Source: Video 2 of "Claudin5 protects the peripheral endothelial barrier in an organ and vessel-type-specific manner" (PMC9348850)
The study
The authors compare how blood vessel walls in several mouse organs hold back or leak tracers, and test what the endothelial tight junction protein Claudin5 does by deleting its gene in adult endothelial cells with tamoxifen.

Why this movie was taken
It compares the response to histamine, a leakage agonist, in the ear skin (dermis) of living, sedated mice. Left panel: control mouse; right panel: Cldn5 iECKO mouse (inducible, endothelial-specific Cldn5 knock-out). A 2000 kDa FITC dextran was injected into the tail vein and marks the blood inside vessels; signal outside vessels is dextran that has left them. About 0.1 µl histamine was injected into the ear skin with a very fine needle; its exact time on the movie clock is not stated. Single-photon microscopy. Pseudocolour shows dextran intensity, apparently black/blue (low) through purple and orange to yellow/white (high). The clock runs 00:00 to 24:24 (read as min:s), about 4 s per distinct frame, each apparently shown twice. The left panel is blank in the last frame. Scale bar 50 µm.

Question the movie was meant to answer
After histamine, does dextran leave the vessels in each panel, and if so where, when and how much?

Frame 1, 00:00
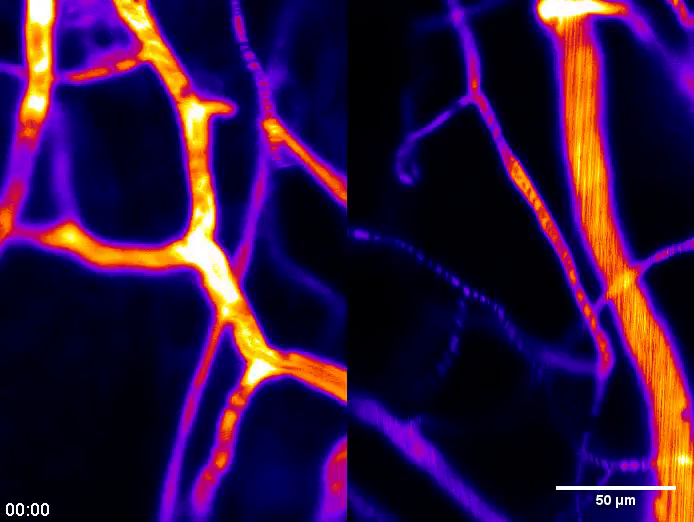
The dermal microcirculation is a network of arterioles, capillaries and venules lined by a single layer of endothelial cells, whose adherens and tight junctions decide what passes between them. Claudin5 is a tight junction protein that helps seal those contacts; in other work on mouse ear skin it lines arterioles, is gradually lost along the capillaries that follow them, and is not detected in venules (PMC6048163). Histamine opens mainly venular endothelium through H1 receptors in mouse ear (PMC4497677), by raising calcium and actomyosin tension and loosening junctions. The experiment asks whether losing Claudin5 makes that opening wider, longer or more widespread.

At this moment both barriers hold. The 2000 kDa dextran, too large to cross closed junctions readily, fills the lumens with sharp edges, and the tissue between vessels is nearly empty in control and knock-out alike; faint hazy bands near the control vessels are probably vessels below focus. So Claudin5 loss alone causes no obvious leak of this large tracer here. Blood is present throughout: red cells, which exclude dextran, break the plasma into beads in the narrow capillaries, and the streaks in the knock-out's wide vessel, about 14 µm across, suggest brisk flow. The branching control vessels are probably venular, but vessel type cannot be confirmed, and the two fields are not matched.

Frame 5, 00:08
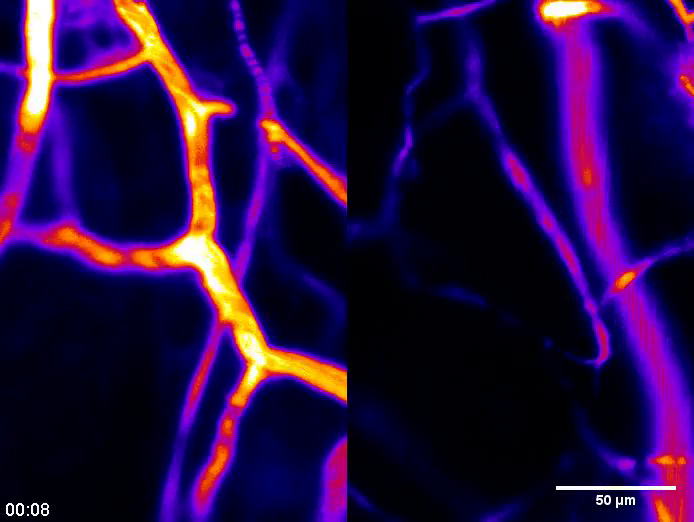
Neither endothelium has opened visibly yet. In the control, dextran still ends sharply at the vessel walls and the tissue between stays dark. Blood keeps moving: the short capillary linking the two upper vessels changes from a broken to a nearly continuous plasma column as fewer red cells occupy it.

The knock-out changes abruptly between 00:04 and 00:08, but this is probably a different depth of dermis rather than a barrier response. The wide vessel and lower capillaries dim and blur while a previously unseen capillary sharpens nearby, and no matching dextran appears outside them. The tissue may have been pushed by the histamine injection, or the recording was interrupted and refocused for it; neither is shown. Lost red-cell beading and weaker streaks could mean altered flow, but defocus hides both, so constriction or stasis cannot be inferred. A small fuzzy patch at the knock-out's upper outer edge could be early leakage or a vessel newly near focus; only its growth would tell.

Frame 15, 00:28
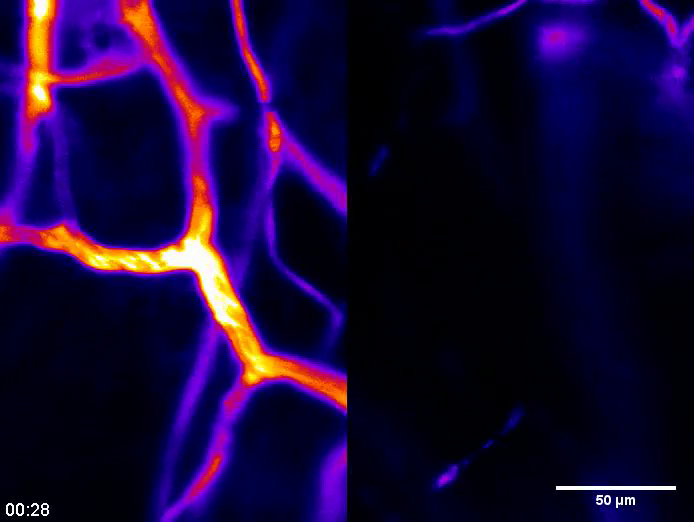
Neither barrier has visibly opened; what changes is mainly the depth of dermis in view. The knock-out's wide vessel nearly vanishes at 00:12, returns at 00:24 with sharp walls and fine flow streaks, then fades again by 00:28 while a superficial-looking beaded capillary reappears. A vessel could hardly empty and refill so cleanly, so the tissue is probably moving through focus, by breathing, handling or injection. Perfusion clearly persisted to 00:24, making lasting stasis or constriction unlikely so far, and no dextran cloud surrounded the vessel then. The fuzzy patch noted earlier is absent at 00:24 and returns beside a sharp capillary at 00:28, so it follows depth and now looks less like leakage.

The control shifts too: a looped capillary replaces the left vessel and then gives way to it again. Its interstitium stays dark, while one capillary changes from beaded to a nearly continuous plasma column, with a short dark gap that is probably a passing blood cell.

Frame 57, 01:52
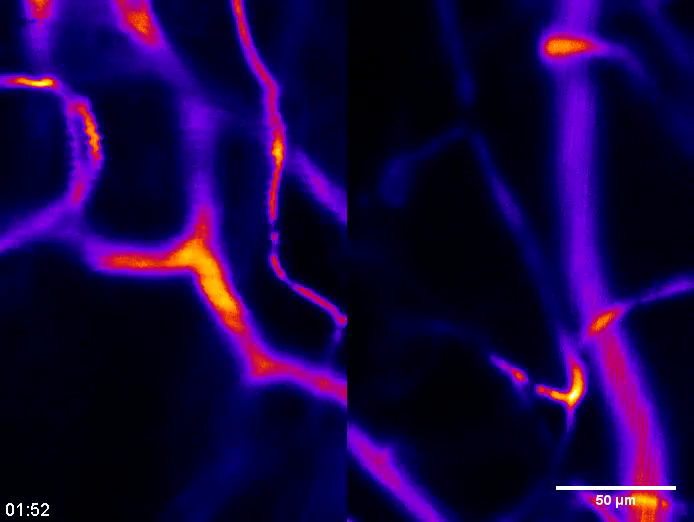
Both barriers still hold 2000 kDa dextran, and both networks stay perfused. In the knock-out, the wide vessel comes back into view by 01:36 and remains at 01:52 with fine lengthwise streaks, consistent with red cells moving through plasma. A hooked capillary beside it carries beaded plasma, and the tissue between them stays dark. This argues against lasting constriction or stasis. The fuzzy patch at the knock-out's outer edge is gone by 01:36 and still absent at 01:52. Escaped dextran this large should linger in the matrix, so the patch was most likely a vessel near focus.

The control trunk dims by 01:52 as a looped capillary sharpens beside it, again pointing to depth rather than lost plasma, and no halo forms around its walls. Brief shaking distorts vessels in both ears, perhaps from breathing, handling or a needle. Either histamine has not yet reached these vessels, or their junctions have not opened enough for detectable leakage; the frames cannot separate these.

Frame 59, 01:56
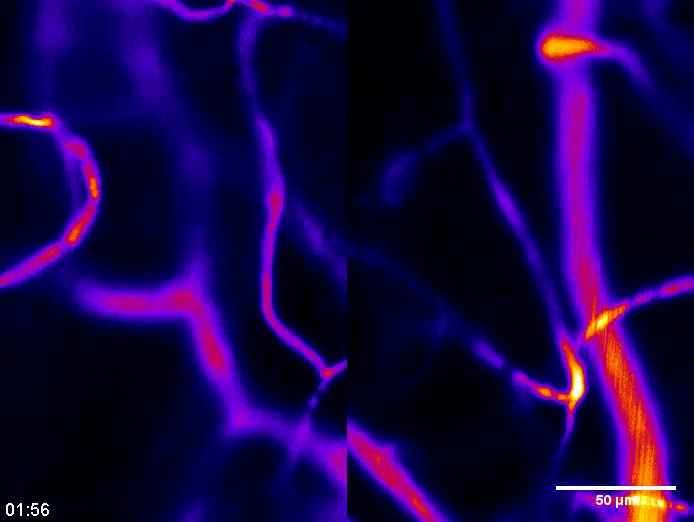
Neither endothelium has opened detectably to the 2000 kDa dextran. The control tissue has slid about 18 µm as a unit and changed depth: its branching trunk dims and softens while the looped capillary stays crisp. The haze around the trunk still follows the vessel course and the wider interstitium stays dark, so this is vessel going out of focus, not tracer spreading into matrix. The capillary beside the trunk changes from a broken to a continuous plasma column, probably because fewer red cells occupy it. A thin branch from it now appears to run into the trunk; if that junction is real and not overlap, it fits a venule collecting capillary blood, though flow direction is not resolved.

The knock-out stays in place, and its wide vessel and hooked capillary brighten together, probably from a small focus change. Lengthwise streaks in the wide vessel and beading in the capillary suggest continued flow, and the tissue between remains dark despite Claudin5 loss.

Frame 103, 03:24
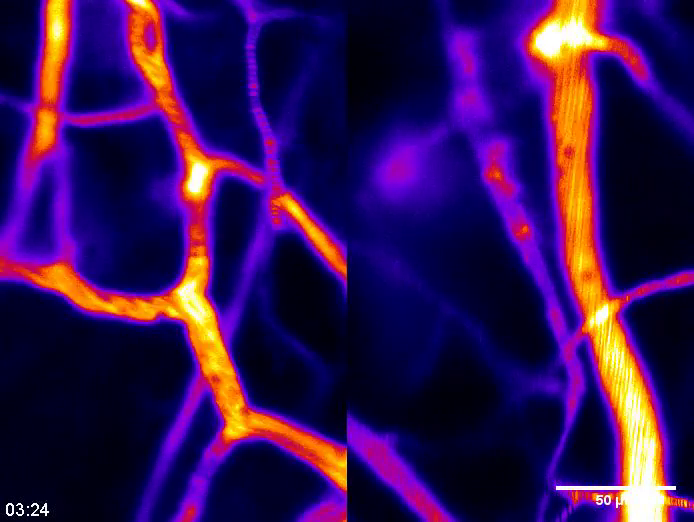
Both barriers show their first plausible signs of opening. In the control, the refocused venule-like network borders dark tissue at 02:08. A small puff of dextran appears beside the left vessel's lower junction at about 02:36, pales by 03:10 and begins to strengthen again by 03:24, while a second site opens against the trunk's upper branch point from about 03:12. These are discrete wall sites rather than whole-vessel outlines, as expected if histamine opens gaps between only some endothelial cells.

In the knock-out, dextran collects as a round cloud at the curved end of a thin side branch, roughly doubling in signal between 02:40 and 03:24. From about 02:52 separate points also brighten along the oblique vessel that this branch joins. The hooked capillary beside the wide vessel had already dimmed by 02:32, so that focus change does not explain them; separate leak sites are probable. The wide vessel keeps sharp edges, suggesting its barrier still holds.

Streaks and shifting capillary beads show that flow continues. Dark round cells become visible in the knock-out's wide vessel from about 02:48. They stay round where faster red cells smear into streaks, so they are probably slow, rolling leukocytes; histamine mobilises endothelial P-selectin and can start such rolling in venules (PMC4396399).

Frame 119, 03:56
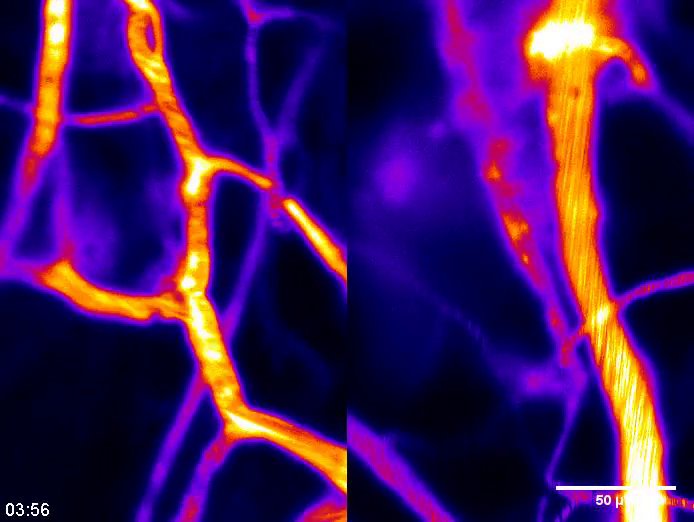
The knock-out's barrier is now leaking more convincingly and over a longer stretch of wall than the control's. Dextran builds up along the oblique vessel in irregular patches that keep their positions and enlarge, as expected where particular endothelial contacts have opened. Haze spreads through the tissue between this vessel and the wide one, more than doubling in signal since 03:24, and by 03:56 another appears in the fork of the wide vessel's upper side branch. The wide vessel stays sharp meanwhile, so focus is an unlikely cause. The round cloud dims slightly as its surroundings brighten a little, perhaps because its tracer is spreading while supply falls.

The control's haze beside the left vessel's lower junction roughly doubles, though it stays fainter and confined, and tracer near the trunk's middle junction becomes clearer, but most wall remains tight. Both networks stay perfused. The wide vessel's outline turns slightly scalloped, possibly from small wall leaks or attached blood cells. Histamine arrival may differ between ears, so the contrast cannot yet be credited to Claudin5 loss.

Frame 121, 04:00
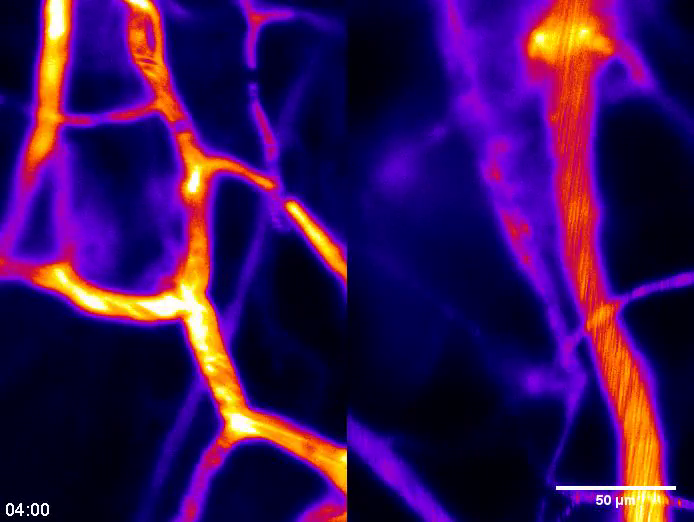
Leakage does not measurably advance in either ear over these four seconds. In the knock-out, the wide vessel's plasma, the patches along the oblique vessel, the haze between them and the round cloud all dim by the same fraction, about 30 per cent, without losing sharpness. Escaped 2000 kDa dextran could not be cleared from the matrix that fast, and a barrier change would not lower lumen and tissue equally, so this is a change in recorded light and not in depth; later knock-out brightness must be read against this lower level. The patches keep their positions and the haze still fills the same gap, which supports tracer held around fixed leak sites.

The wide vessel still shows fine lengthwise streaks, and the dark spot in its upper lumen is gone, as expected of a moving blood cell. Control haze beside the left vessel's lower junction persists without clear growth. A dark gap now interrupts the plasma in the thin capillary to the right of the trunk, probably a blood cell in transit.

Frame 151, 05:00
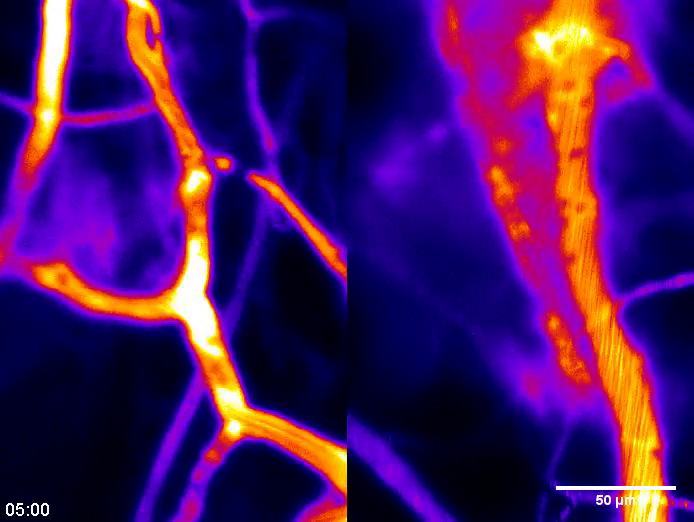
The knock-out's leak now spreads quickly, and new wall sites join the old ones. The established patches on the oblique vessel stay in place and brighten. A fresh one appears near its lower end from about 04:20 and lengthens by 05:00, suggesting more endothelial contacts have opened. Escaped dextran turns the gap up to the wide vessel into an almost continuous band and pools around the upper side branch. The lumens brighten too, but the tissue gains proportionally more, so light collection alone cannot explain it. From about 04:20 haze also starts to rise on the wide vessel's opposite side, with its source unclear. Streaks show that flow still supplies tracer. Several dark round cells lie in the wide vessel at once, many against its wall, and change place between frames, so leukocytes are probably rolling there, which favours a venule over an arteriole.

The control's haze beside the left vessel's lower junction also grows and extends upward, but it stays pale and mostly between that vessel and the trunk. A plasma gap in the trunk's side branch is probably passing blood cells. Leakage is thus wider in the knock-out, though histamine dose and vessel type remain unmatched.

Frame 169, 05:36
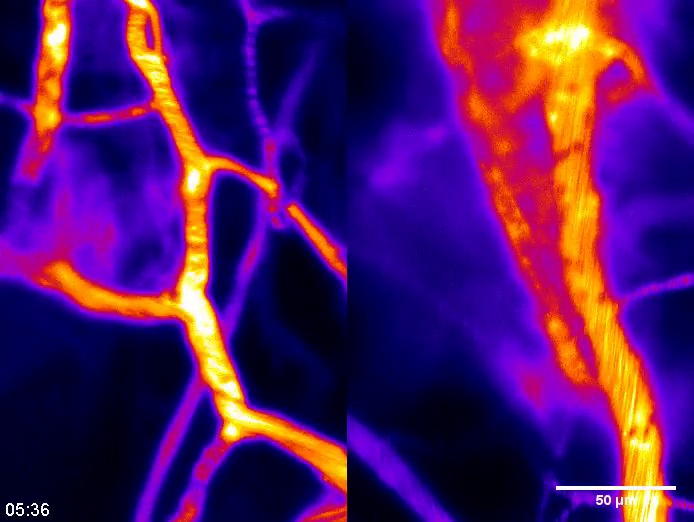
The knock-out's barrier keeps leaking, and escaped dextran is now merging into a continuous pool. Tracer rises by about a fifth in the middle of the gap between the oblique and wide vessels and around the upper side branch, and less in the upper gap, so patches that stood apart at 05:00 are blending with each other and with the surrounding haze. The tissue beyond the wide vessel, still faint, gains proportionally most. The wide vessel's lumen brightens by less than a tenth over the same interval, so supply of tracer to the tissue is still outrunning its dispersal. No clearly separate new leak site appears. Streaks in the wide vessel show that it is still perfused, and dark round cells remain along its wall.

The control leaks slowly from the same place: haze around the left vessel's lower junction brightens and blurs the adjoining wall, while tissue farther away stays nearly dark. The left vessel's lower segment loses its plasma column by 05:36, probably through packed red cells or a focus change, and the trunk's side branch refills. Bright plasma stretches in the trunk give way to fine cross-bands, suggesting a changed flow or red-cell distribution.

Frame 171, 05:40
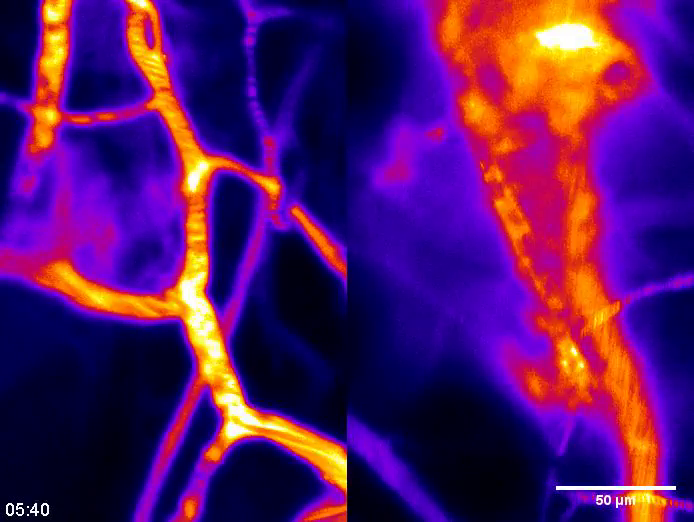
The knock-out's escaped dextran probably did not jump in these four seconds; a different depth of the same leaking tissue has come into view. The wide vessel dims and loses definition along its length, while the patches beside it sharpen into a chain of small deposits with bright points at the lower end. Capillary segments now stand out across the wide vessel, so the plane has probably moved to their level. Vessel and tracer changing in opposite directions rules out a simple gain in light. Much of the dextran therefore lies at a different depth from the wide vessel's centre, clustered along the oblique vessel's wall and pooled around the upper side branch, where it is now brightest. The blending reported at 05:36 was partly defocus, since the patches are still distinct. Faint streaks show that the wide vessel is still perfused, so its dimming does not indicate constriction.

In the control, haze near the left vessel's lower junction is essentially unchanged, and tissue farther away remains dark.

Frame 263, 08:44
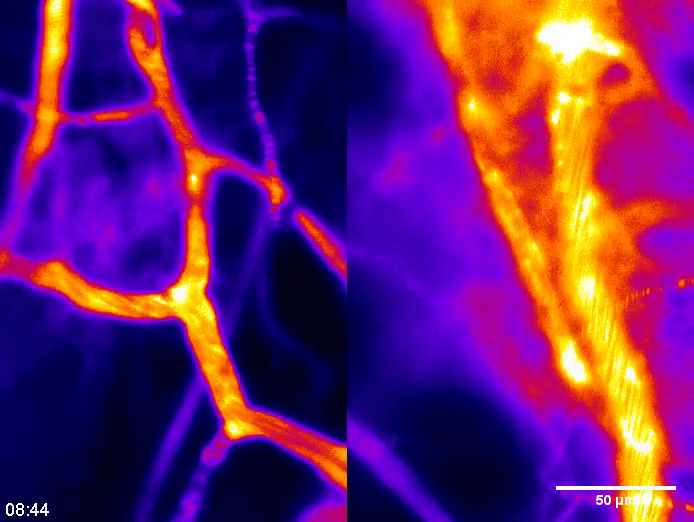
The knock-out's leak now reaches both sides of the wide vessel, whose own wall has probably opened. The vessel comes back into focus soon after 05:40, then fixed bright spots and a crosswise line strengthen along it while flow streaks continue. They may be dextran caught at endothelial contacts or beneath the basement membrane. The tissue beyond its far wall, already hazy by 06:08, fills continuously through 08:44, earliest near the upper side branch and the vessel and about two minutes later toward the field's edge. It rises far more than the lumen does. So the earlier view that this vessel stayed tight no longer holds, although tracer from the side branch could contribute. The deposit at the oblique vessel's lower end enlarges until about 08:16, then changes little, while fainter tracer spreads outward. A rounded region below stays dark, perhaps a structure that excludes dextran or simply tissue not yet reached.

The control's haze beside the left vessel's lower junction has stopped growing and pales. A much fainter haze meanwhile creeps into the tissue below the left arm, so some tracer is spreading, or leaking slowly, beyond the first pocket. Its lumens dim too, so resealing is likely but unproven. The left vessel's lower segment carries plasma again, so its gap was temporary.

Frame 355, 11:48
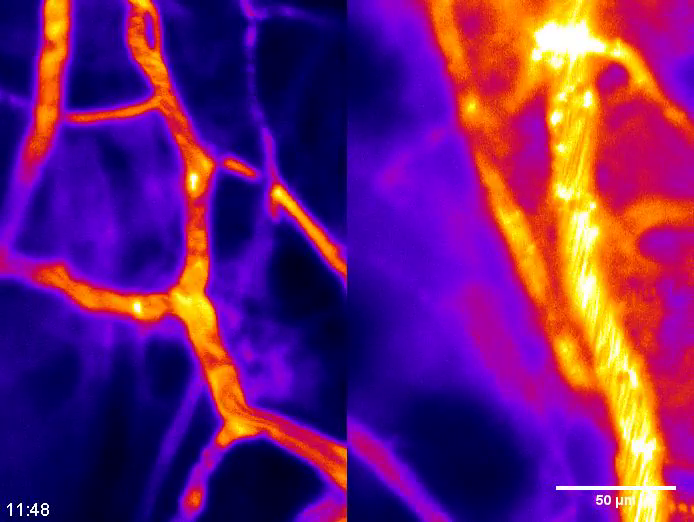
The control's venule-like trunk opens at new wall sites, so the plateau of the old haze did not mean its leak was ending. From about 09:24 dextran escapes along one side of the lower trunk, forming patches at the wall by 09:44 and a cloud beyond by 10:16. The patches then fade while paler tracer stays in the matrix, as expected if the gaps reseal within a minute or two and the escaped dextran disperses. A second, weaker site opens under the trunk's left arm by 10:48, beside a bright spot that holds its place, and has paled by 11:48. Faint haze keeps building farther below that arm. Histamine gaps here seem brief, local and unsynchronised.

The knock-out's leak nears a plateau. The lower deposit pales, and the upper part of the pool between its two vessels pales until about 10:10 but recovers by 11:48, while tissue beyond the wide vessel still gains slightly. A slug of dextran-rich plasma moves along the thin side branch at 09:04 and empties into the oblique vessel by about 09:16, so that vessel probably collects capillary blood. Bright points multiply along the wide vessel's wall, and streaks show continued flow. The rounded region still excludes dextran, favouring a real structure.

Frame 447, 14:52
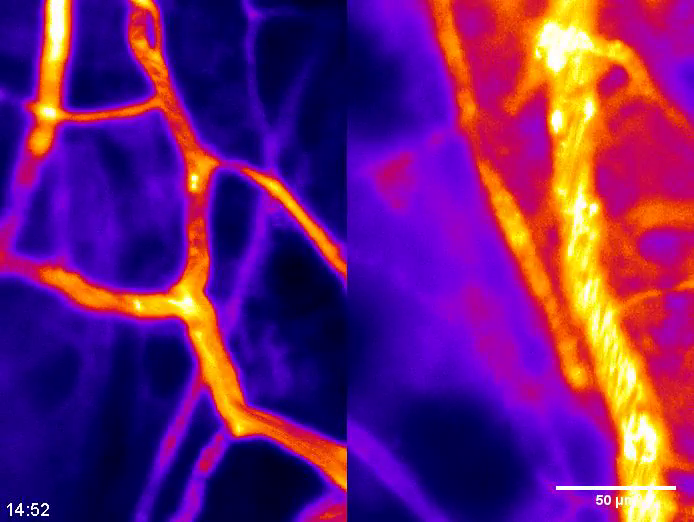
The control's barrier has largely resealed near the trunk. The patches beside the lower trunk and the haze under its left arm keep fading, although lumens full of bright plasma could still supply tracer, and no new site opens; tissue farther out below the left arm brightens only slightly. The trunk's side branch shows a plasma gap at nearly the same place until 13:52 and is continuous by 14:52. So my "passing cell" reading may be too simple: a temporarily lodged leukocyte or packed red cells could have held the gap.

The knock-out's main leak has levelled off, but its pool remains on both sides of the wide vessel. The curved end of the thin side branch becomes active: a round haze grows there from about 13:20, a very bright slug of plasma gathers at 14:08, lengthens along the branch by 14:20 and is gone at 14:24, when the oblique vessel's upper segment brightens. So blood probably runs from this capillary into the oblique vessel, as in a vessel collecting capillary blood, and its inflow is intermittent. Haze left around the curve suggests that a little dextran also escaped. A bright ring, about 15 µm across, appears in the lower wide vessel, perhaps dextran outlining endothelial contacts or an attached cell. Streaks show continued flow.

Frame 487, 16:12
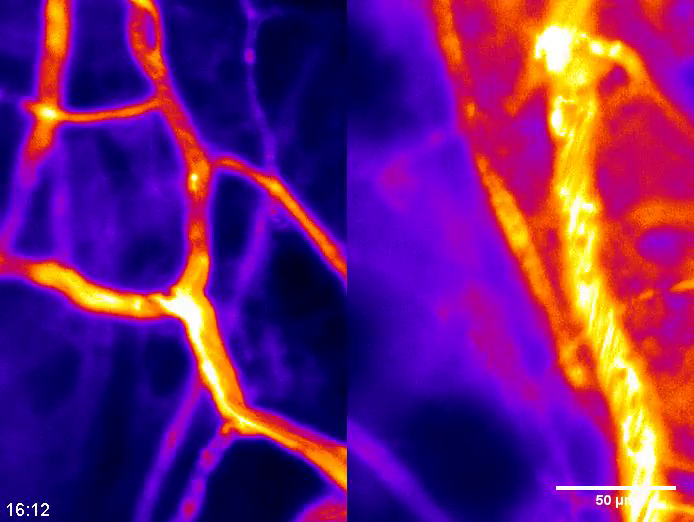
Neither barrier opens further, and the control stays resealed while its blood flow continues. Haze between the control's vessels neither grows nor clears, although plasma-rich stretches repeatedly brighten and dim the trunk, so its lumens still hold tracer that open gaps could pass. By 16:12 a bright plasma stream from the left arm continues down one side of the lower trunk beside a duller, probably red-cell-rich stream. Such unmixed streams are expected where two inflows meet, supporting my venule reading, though direction is unproven. A spot below the trunk's upper branch point keeps its place through this traffic, so it is probably dextran held at the wall near an early leak site.

In the knock-out, the pool persists on both sides of the wide vessel. The haze left around the curved side branch after the plasma slug keeps paling, consistent with a little escaped dextran dispersing. Dextran deposits at the upper side branch merge and brighten, and the lower ring loses its outline, favouring a changing deposit or attached cell over fixed junctions. A thin capillary crossing the wide vessel fills intermittently, so small vessels remain perfused too.

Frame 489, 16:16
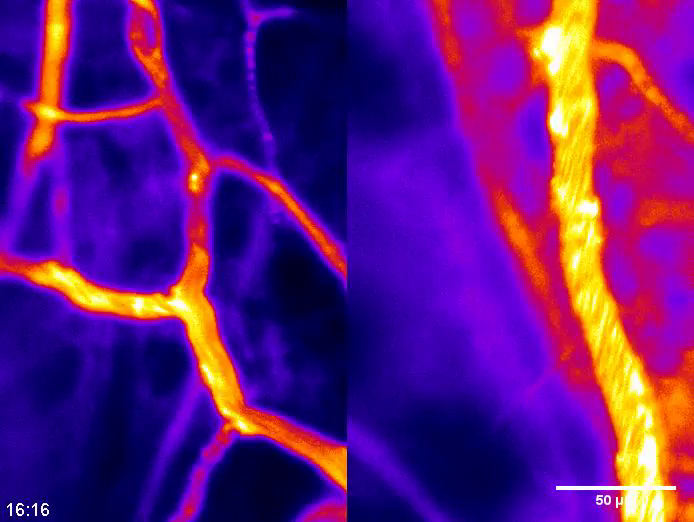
The knock-out's leak probably did not reverse in these four seconds; the view has moved to another depth of the same leaking tissue. The wide vessel sharpens and fills with even, slanted flow streaks while the oblique vessel and the surrounding pool dim together, and 2000 kDa dextran could not leave the matrix that fast. Many bright spots across the wide vessel's face vanish, but those at its margins and at the upper side branch remain. This suggests that the lost spots lay on the near or far wall, with dextran held at the wall rather than carried in the plasma. Several rounded, tracer-poor areas now show in the pool beside the vessel, probably cells or other structures that exclude dextran. The merging deposits and fading ring I reported at 16:12 may therefore partly reflect depth.

The control stays sealed, with no new haze. The bright and dull streams in its lower trunk become less distinct, so the mix of plasma and red cells is still varying, and its thin upper capillary shows beaded plasma.

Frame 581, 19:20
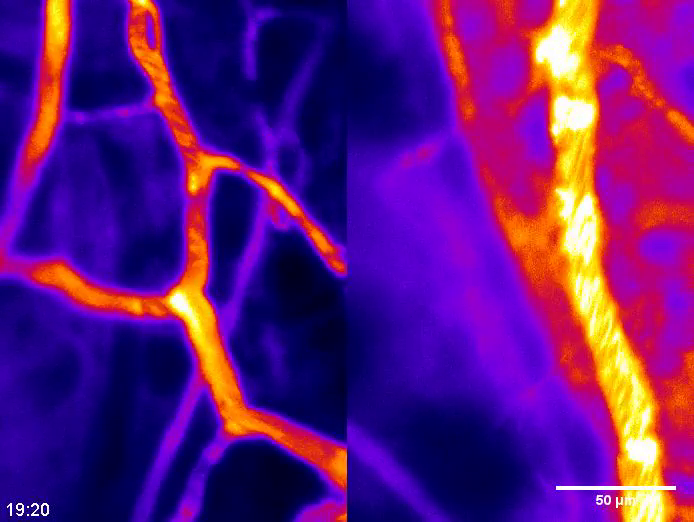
The control stays largely resealed while blood is redistributed through its vessels. The tissue around the trunk gains no haze, even when the left arm and lower trunk fill with very bright plasma at 16:48; only the faint haze far below the left arm creeps up a little. The capillary linking the left vessel to the trunk carries continuous plasma until 18:16, then beads from its left end and is nearly devoid of plasma by 19:20. Red cells have probably packed into it, though plugging or slowed inflow is possible. Oblique bands in the trunk also suggest more red cells. The long-lived spot below the upper branch point fades after 18:16, so that dextran deposit may finally be dispersing.

The knock-out's overall pool barely changes, but tracer between the oblique and wide vessels rises by about a quarter from 17:36 to 18:12 and stays as a broad patch at 19:20. Tissue higher in the same gap and beyond the wide vessel stays constant, so a late local leak is more likely than a depth change. Bright spots return across the wide vessel's face. Streaks show persistent flow, and the upper right branch becomes beaded as red cells break up its plasma.

